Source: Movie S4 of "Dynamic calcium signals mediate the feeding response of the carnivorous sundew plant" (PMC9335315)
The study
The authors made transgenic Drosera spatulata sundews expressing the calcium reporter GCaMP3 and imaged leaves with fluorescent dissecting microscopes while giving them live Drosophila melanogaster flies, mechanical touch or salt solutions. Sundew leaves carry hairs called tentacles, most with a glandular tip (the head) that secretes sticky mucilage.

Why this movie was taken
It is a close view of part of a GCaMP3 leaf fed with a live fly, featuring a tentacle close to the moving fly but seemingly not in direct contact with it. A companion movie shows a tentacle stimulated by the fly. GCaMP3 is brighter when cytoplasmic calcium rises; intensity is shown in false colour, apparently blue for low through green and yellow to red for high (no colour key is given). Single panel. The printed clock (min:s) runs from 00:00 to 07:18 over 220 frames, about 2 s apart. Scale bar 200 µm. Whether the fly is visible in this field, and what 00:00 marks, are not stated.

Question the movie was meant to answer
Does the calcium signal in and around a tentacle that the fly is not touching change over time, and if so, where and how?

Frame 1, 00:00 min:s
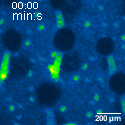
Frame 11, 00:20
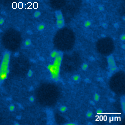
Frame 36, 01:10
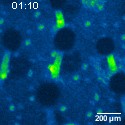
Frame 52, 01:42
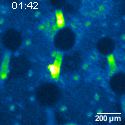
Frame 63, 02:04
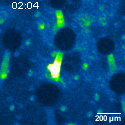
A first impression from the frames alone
Three separated sites start almost together, much too fast for the blade wave. Seen: the upper stalk, the right stalk base with its blade cells, and the upper-right blade patch, several hundred µm apart, all become active between about 00:40 and 01:00 with no front crossing between them. Later blade fronts move at only about 1.5-5 µm/s. Inference: a fast signal, perhaps electrical or a mechanical jolt of the leaf, may start several local sources, each of which then sends out a slow calcium wave. Separate contacts outside the field are the main alternative.

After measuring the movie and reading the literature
Three leaf spots start calcium waves almost together
About half a minute after a fly was placed on one sundew leaf, three of at least eight spots in view, 0.3-0.6 mm apart and outside the visible body of the fly, began calcium rises within about 8-14 seconds of each other, too close in time for the slow surface wave to have linked them; what started them is unknown.

What cannot be tested comes first: no movie here logs fly contacts at 2 s, records voltage, or gives a second usable fly leaf. So the cause stays open, and the finding is one event on one leaf, with 0 of 5 opened movies as an independent repeat.

The observation itself holds. After undoing the colour map, calcium starts to rise at about 31-33 s (right stalk base), 34 s (upper stalk) and 39 s (upper-right blade patch), 284-617 µm apart; one side of the right base may start at 25 s. Two of the three gaps between sites stay quiet until about 80-90 s; the third is too close to a source to judge. Blade fronts from the sites move at 2.0-3.6 µm/s, too slow to link them in 8-14 s. Drift, splices and jitter do not explain it. But these are 3 of at least 8 sources: the others start between about 65 and 257 s, and the post hoc chance of such a triplet is about 0.035.

Movie S4 is a crop, turned by 45 degrees, of whole-leaf Movie S2 on the same clock, so the fly can be seen. Its visible body is about 1.1-1.7 mm from the sites at 32 s, and it changes posture between 0:32 and 0:40. That suits a shared trigger, but parts of the right base start earlier, S2 has 8 s steps, legs are not resolved, and a dark shadow comes near the edge patch.

In 4 of 5 stalks the rise starts low and reaches the head end 12-34 s later; the upper stalk is ambiguous, and in three stalks the lowest point is not the earliest. The one fly-touched stalk measured, in S3, runs from head to base over 94 s. This argues against touches at each head, but bent tentacles can also signal near the base. Bending in S5 is much faster than the 40-60 s ramps here. The left head moved about 4 µm at 32-40 s, yet its own stalk stayed quiet until about 173 s.

The interpretation is partly supported: separate local sources with slow waves are seen; a fast shared trigger is inferred at about 0.4, and nothing shows that it is electrical. A Drosera paper states that action potentials do not enter trap tissue.

The source paper already reports untouched tentacles with slow local waves and shows this field in Fig. 1B, with speeds in 1C; the supplement adds methods only. New here are the relative timing, the quiet gaps and the direction. Several leaves imaged at 10 frames per second with legs in view and surface electrodes would decide.

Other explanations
1. Separate contacts or mucilage tugs by legs or wing, about 0.3. For: legs are not resolved; a dark fly-side shadow reaches, by eye, to about 0.4 mm from the UR patch at 32 s and is gone at 40 s; the left head moved about 4 µm at 32-40 s; the paper says bent tentacles can signal near the base. Against: 4 of 5 stalks start low, unlike the one contacted S3 tentacle; the head that moved belonged to a stalk that stayed quiet; bending in S5 (one movie) lights a stalk within 1-2 s, whereas here the ramp takes 40-60 s. 2. Independent slow responses to fly chemistry or struggling, with near-coincidence by chance, about 0.2. For: p about 0.035 post hoc, staggered later sources, early right base. 3. Whole-leaf jolt, about 0.05. Against: blade shift at most 0.2 px in S4 and 0.04 px between S2 frames. Very small or sub-frame jolts are not excluded. 4. One slow surface front, about 0.03. Against: quiet gaps in two of three pairs. For the upper-UR pair, gap evidence is weak, but neither site's 2-4 µm/s front could cover 284 µm in 5 s. 5. The S7 systemic wave, about 0.02: it lights all tissue and runs at about 1.6 mm/s.

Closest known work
Nearest: PMC9335315 (opened, source), which reports untouched tentacles responding with slow local waves. Left as new: relative timing of the sources in one event, the quiet gaps, and the low-in-stalk start in 4 of 5 stalks. PMC8904797 (opened, passages): concentric calcium waves at 1.0 µm/s from Arabidopsis trichomes; same local-source geometry, but trichomes were touched directly. PMC10181276 (opened, passages): says Drosera action potentials run from below the head to the tentacle base but not into trap tissue, which speaks against simple electrical spread between tentacles. PMC8857258 (opened, passages): Venus flytrap receiver hairs with calcium moving podium to tip at 2.66 mm/s; same direction, far faster. PMC9740574: search listing only.

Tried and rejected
Distance-to-fly test in S2 (139 peaks): not used, because many of the 40 s onsets lie where the fly's shadow moved, and the list mixes stalks with small glands; it showed no clear rule of onset with distance. The fly mask after 40 s fails (0 or above 2 mm). Plane fit of source times: loose. S3 early onset map: spoiled. S3 was sought in S2 and not found (best NCC 0.52). Jolt test: registration shows the f64-66 jitter as at most 0.1 px, so it is not a sensitive test. The 'five of five base-first' reading of my first draft was narrowed to 4 of 5 low-in-stalk after rereading checks.

